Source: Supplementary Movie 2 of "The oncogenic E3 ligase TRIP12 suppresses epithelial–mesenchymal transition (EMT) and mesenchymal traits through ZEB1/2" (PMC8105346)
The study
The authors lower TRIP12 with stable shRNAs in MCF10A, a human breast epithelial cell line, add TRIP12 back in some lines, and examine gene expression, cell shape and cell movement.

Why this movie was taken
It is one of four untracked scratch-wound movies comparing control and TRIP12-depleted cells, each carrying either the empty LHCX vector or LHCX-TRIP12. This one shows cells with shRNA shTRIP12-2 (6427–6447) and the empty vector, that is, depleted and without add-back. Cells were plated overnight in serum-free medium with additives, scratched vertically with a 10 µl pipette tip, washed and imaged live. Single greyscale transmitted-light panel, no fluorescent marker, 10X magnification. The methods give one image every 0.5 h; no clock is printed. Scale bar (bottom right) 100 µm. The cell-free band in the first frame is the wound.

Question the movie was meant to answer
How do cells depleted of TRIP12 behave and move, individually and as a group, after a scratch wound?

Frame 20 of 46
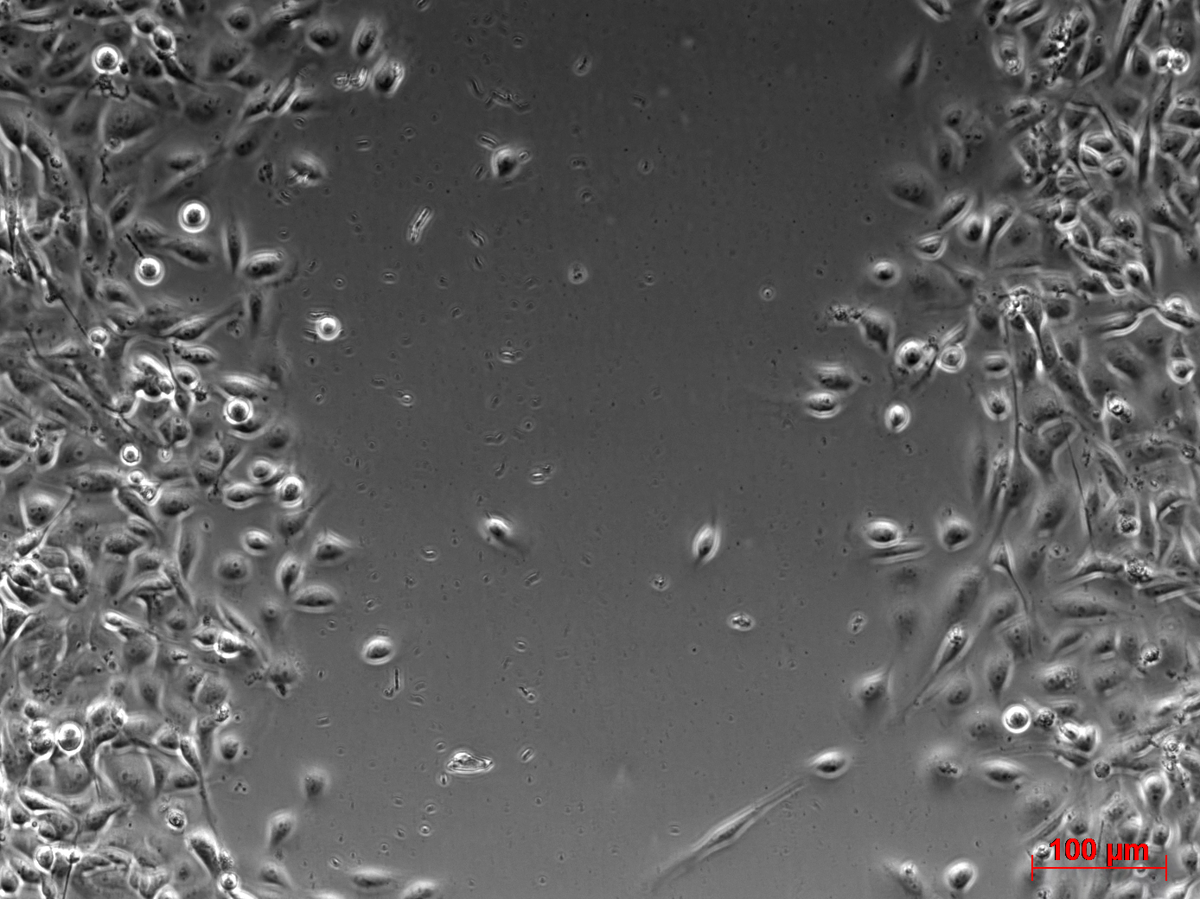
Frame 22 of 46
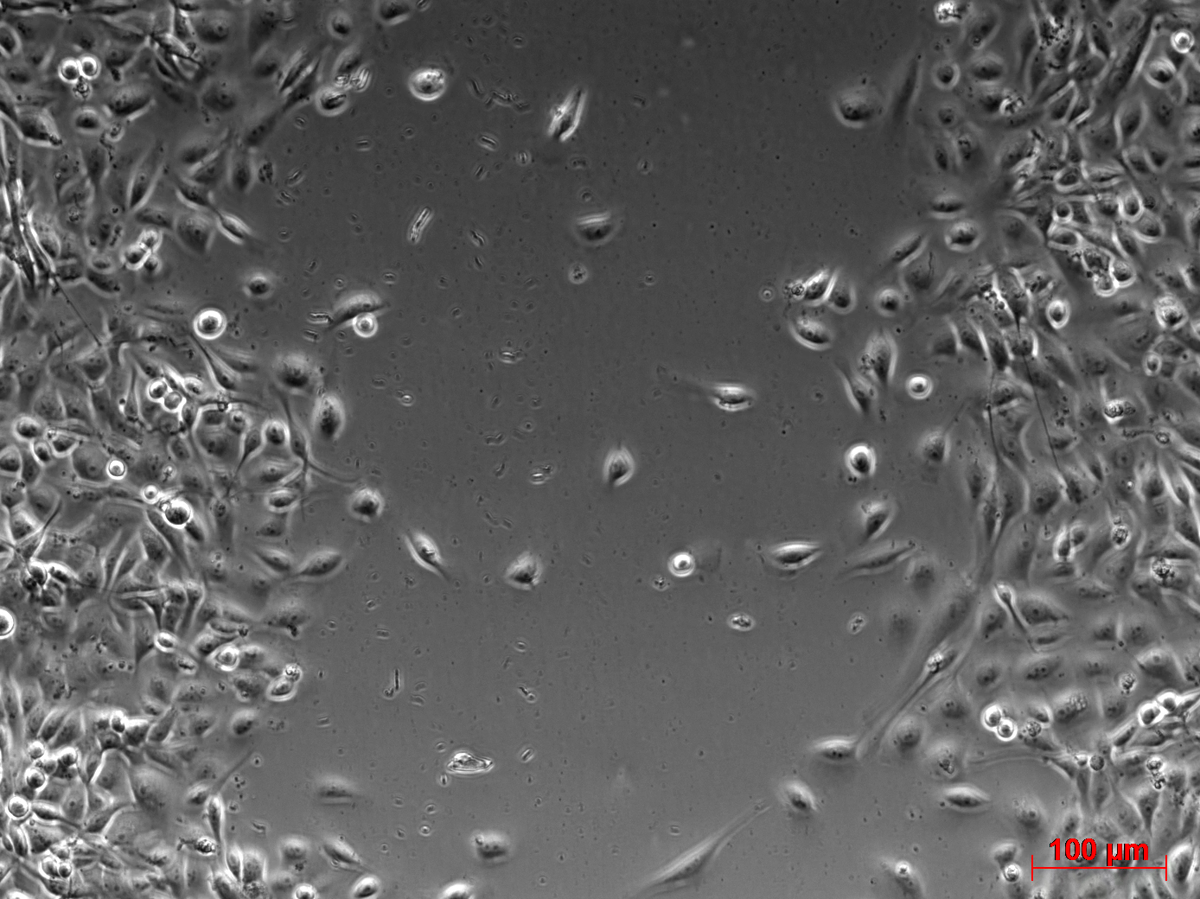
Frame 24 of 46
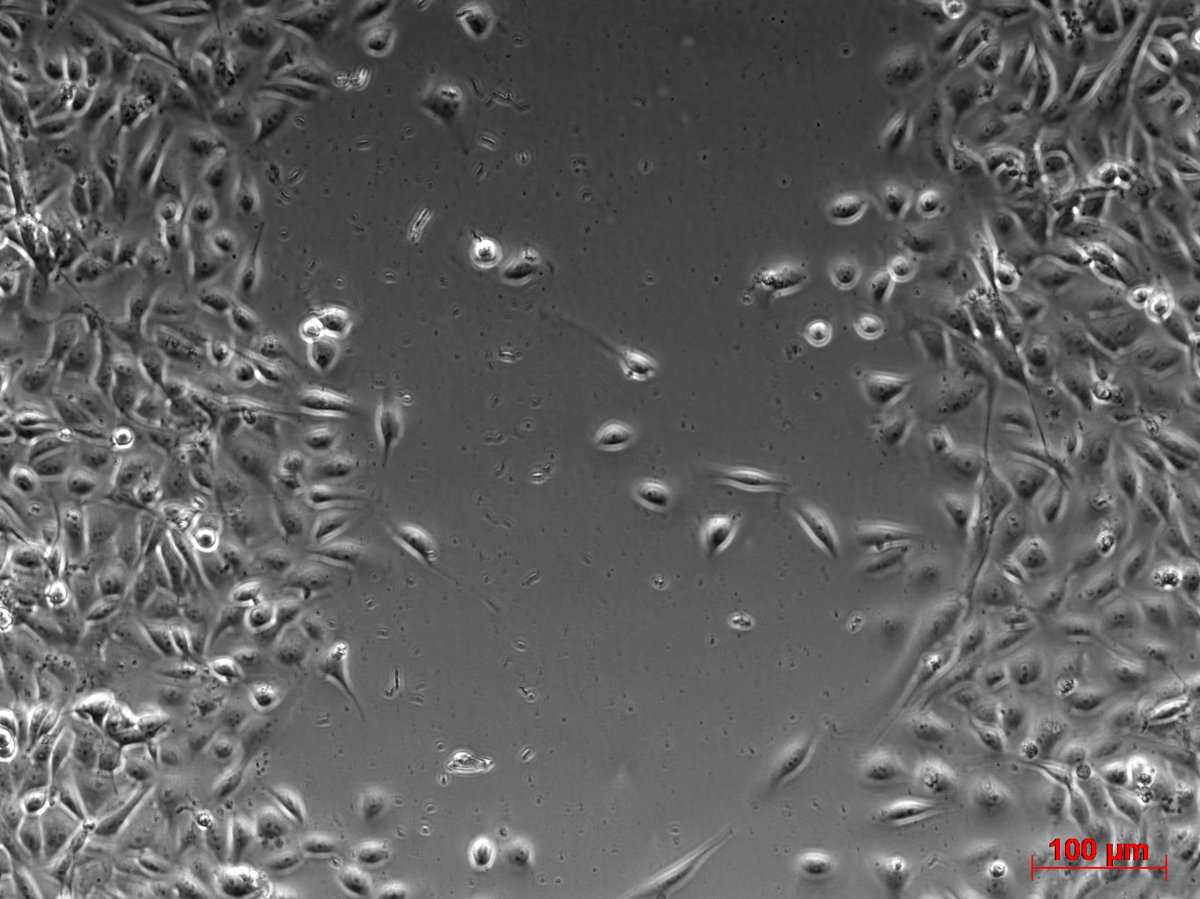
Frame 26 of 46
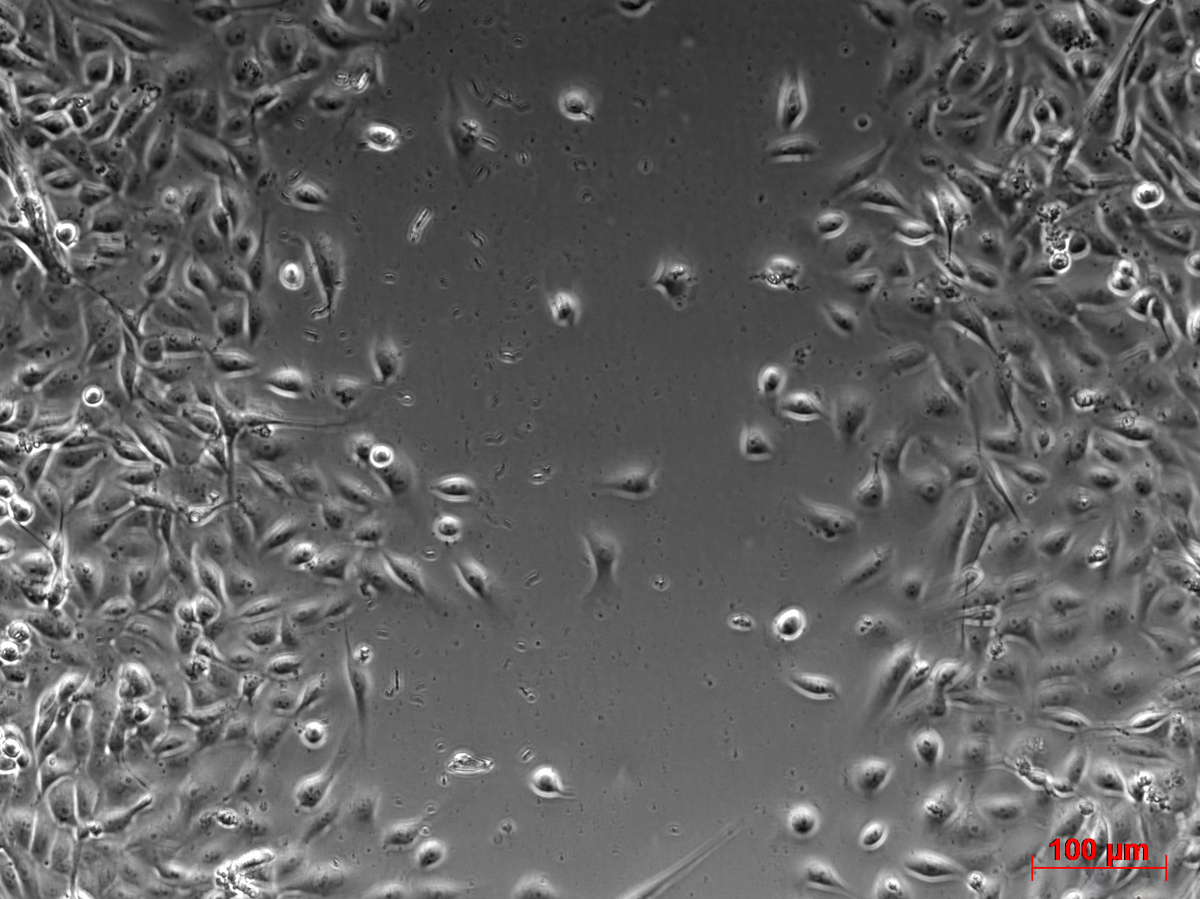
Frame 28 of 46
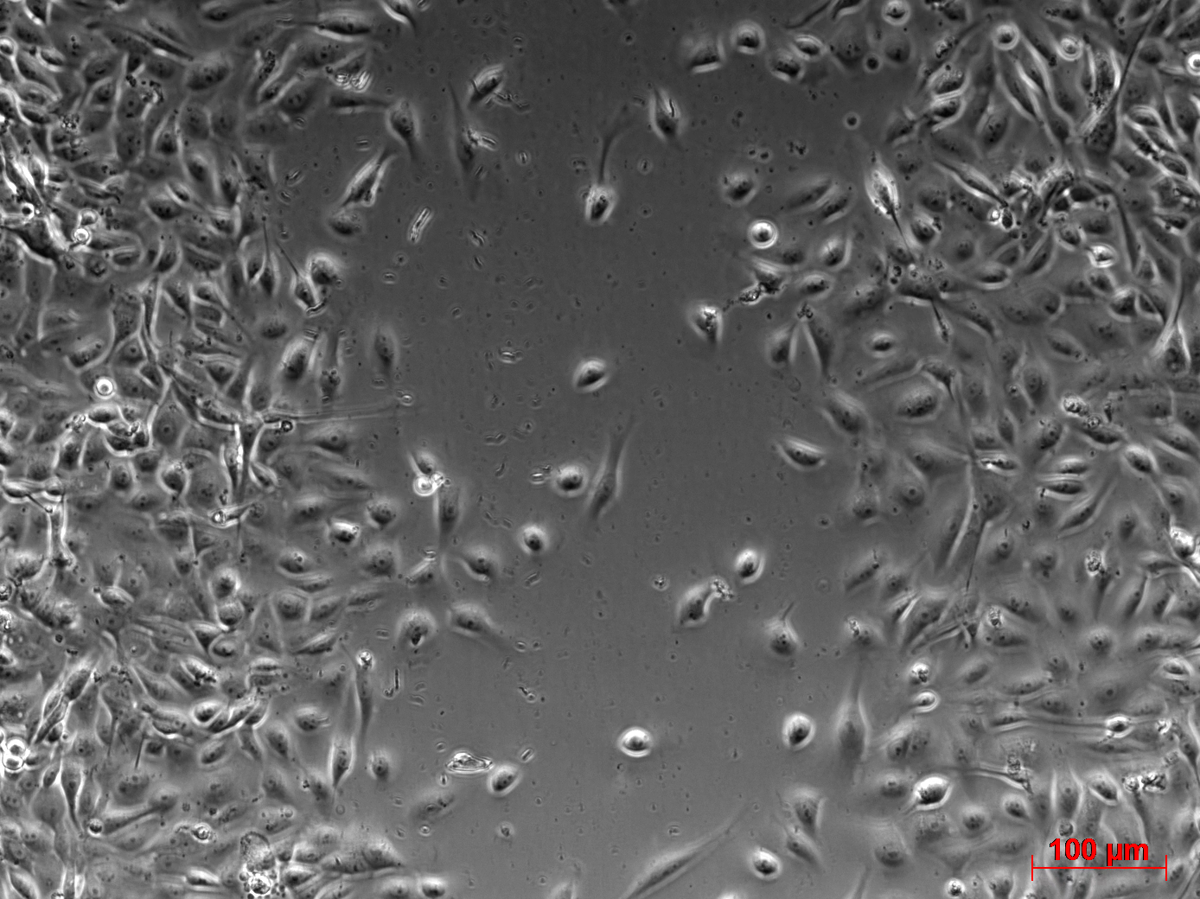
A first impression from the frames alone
A patch of about six or seven cells looks rounded at once, then is spread an hour or less later. In frame 24 about six to seven neighbouring cells are compact with bright rims, several arranged as pairs. In frame 22 most cells in this region are elongated, and by frame 25 most there are spread again. Chance overlap of independent mitoses seems a poor fit for so many. Alternatives are sister pairs from clustered divisions, a shared contractile pulse (for example local calcium or Rho activation), or brief weakening of adhesion. The notes mention some rounding here but not its apparent synchrony. A smaller group of rounded cells near the same margin in frame 30 hints at recurrence.

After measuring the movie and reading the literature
Clustered cell rounding is probably chance in a snapshot
About six neighbouring crawling breast cells do look rounded in one frame of one movie, but rounded cells are common throughout it, groups this large appear about as often as chance predicts, and cells move too far between half-hour frames to show that the same cells rounded together.

The test this claim most needs, following the same cells through frames 22-25, could not be made: only 1 of about 6 patch cells has an author track. What follows tests whether the patch stands out.

The still image is described fairly. In frame 24, outside the right flank, about six cells are compact with bright rims. A ring detector checks of 14 cells in that window round, five of them patch cells, against 2-6 in frames 19-23 and 25-30. The peak survives a stricter threshold but not a looser one. Sharpness is steady, so this is not a focus jump.

Synchrony is not established. Rounded cells are a standing feature of this loosened margin: a similar group is there in frame 20, with more in frames 28-30. One bright frame-24 cell can be joined by position to one already round in frames 21-23. The authors' tracks step about 20 µm per frame, a quarter exceeding 33 µm, while neighbours sit roughly 26-39 µm apart, so different cells may be compared. The single tracked cell does change from elongated to compact.

Shuffling the round label among detected cells in each frame, with 472 of 3,624 round, the largest frame-24 group has p=0.127. Groups as large occur in 97% of shuffled movies, and round-round pairs number 195 against 182±13. A planted seven-cell burst gave p=0.001, so a strong event would be seen; a weak one might not. Four other movies show no clustering, though one was never inspected by eye.

Several numbers lean the other way: an uncorrected window p of 0.005, a place-specific transient p of 0.03 at one of three radii, and p=0.007 for a group of six in frame 23, where a check shows scattered single bright cells at the left edge. The first two were chosen after seeing the patch; the third is p=0.40 movie-wide. An earlier positive clustering result came partly from duplicate detections.

The best explanation is independent rounding, with the eye picking the richest patch. Why each cell is round is untested; some may be dividing, and a sister pair is plausible. A calcium or Rho pulse has no support here.

The source paper reports dislodged, fast, poorly directed cells, not this patch. The nearest known result is individual rounding during fast, less persistent migration of RhoB-depleted cells; rounding that interrupts spreading is known in MCF10A. Nothing is left as an established new finding, so I score it low.

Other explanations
1. Shared contractile or calcium/Rho pulse, about 4%. For: about six compact neighbours in one frame; window count 4, 7, 4. Against: no excess over shuffle after allowing for the search; 0 of 4 other movies cluster. Deciding test, a reporter at 1-2 min, cannot be run here.
2. Clustered divisions or sister pairs, about 6% for the whole patch. For: some cells lie as pairs; a large doublet at (1035,400) in frame 25 looks mitotic, so some round cells are probably dividing. Against: most patch cells are small and asymmetric with a visible dark body. Mother-to-daughter tracking was not done, so one sister pair remains plausible.
3. Local brief adhesion loss, about 4%. For: the source paper reports changed integrin and cadherin expression in these cells. Against: this is a lasting, culture-wide change and does not predict one patch. Untested.
4. Focus shift, duplicate frame or display artefact, about 1%. Against: steady sharpness and frame differences, and spread cells in the same frame.

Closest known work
Nearest: PMC3376739 (passages opened). RhoB-depleted PC3 cells migrate faster and less persistently, frequently round up, then extend new protrusions. Same: fast, poorly directed cells with individual rounding. Different: prostate cells, RhoB; no neighbour synchrony in the passages read.
PMC4072770 (passages opened): in MCF10A, spreading is interrupted by retraction and rounding in 10% of untreated cells and 25-30% after Arp2/3 inhibition. Same line; different: freshly plated cells, drug, no patches.
PMC8105346 (source, passages opened): same movie; dislodgement and speed only.
Listed, not opened: PMC11308913 (ERK waves in MCF10A), PMC3086868 (keratocytes at low adhesion small and round).
Left as new: nothing established. Only synchrony between neighbours would have been new, and it is not supported.

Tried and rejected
Segmentation by local texture merged touching cells and was dropped. A multiprocess run returned nothing. The first shuffles suggested excess pair clustering (within-frame p=0.002 in Movie 2, 0.025 in Movie 4) and a group of 7 in frame 23; one cell had been detected three times within 2 px, and after duplicate removal the excess vanished (p=0.16 and 0.78). The transient scan and window counts were not rerun after duplicate removal. Focus-jump artefact rejected. Round fractions across conditions (13.0, 11.7, 4.4, 7.7, 16.3% in Movies 2, 4, 9, 1, 3) were not interpreted: contrast and possible debris differ. Not run for lack of calls: cell-by-cell tracking of the patch, mitosis scoring, inspection of Movie 3, clustering inside the dense flanks.

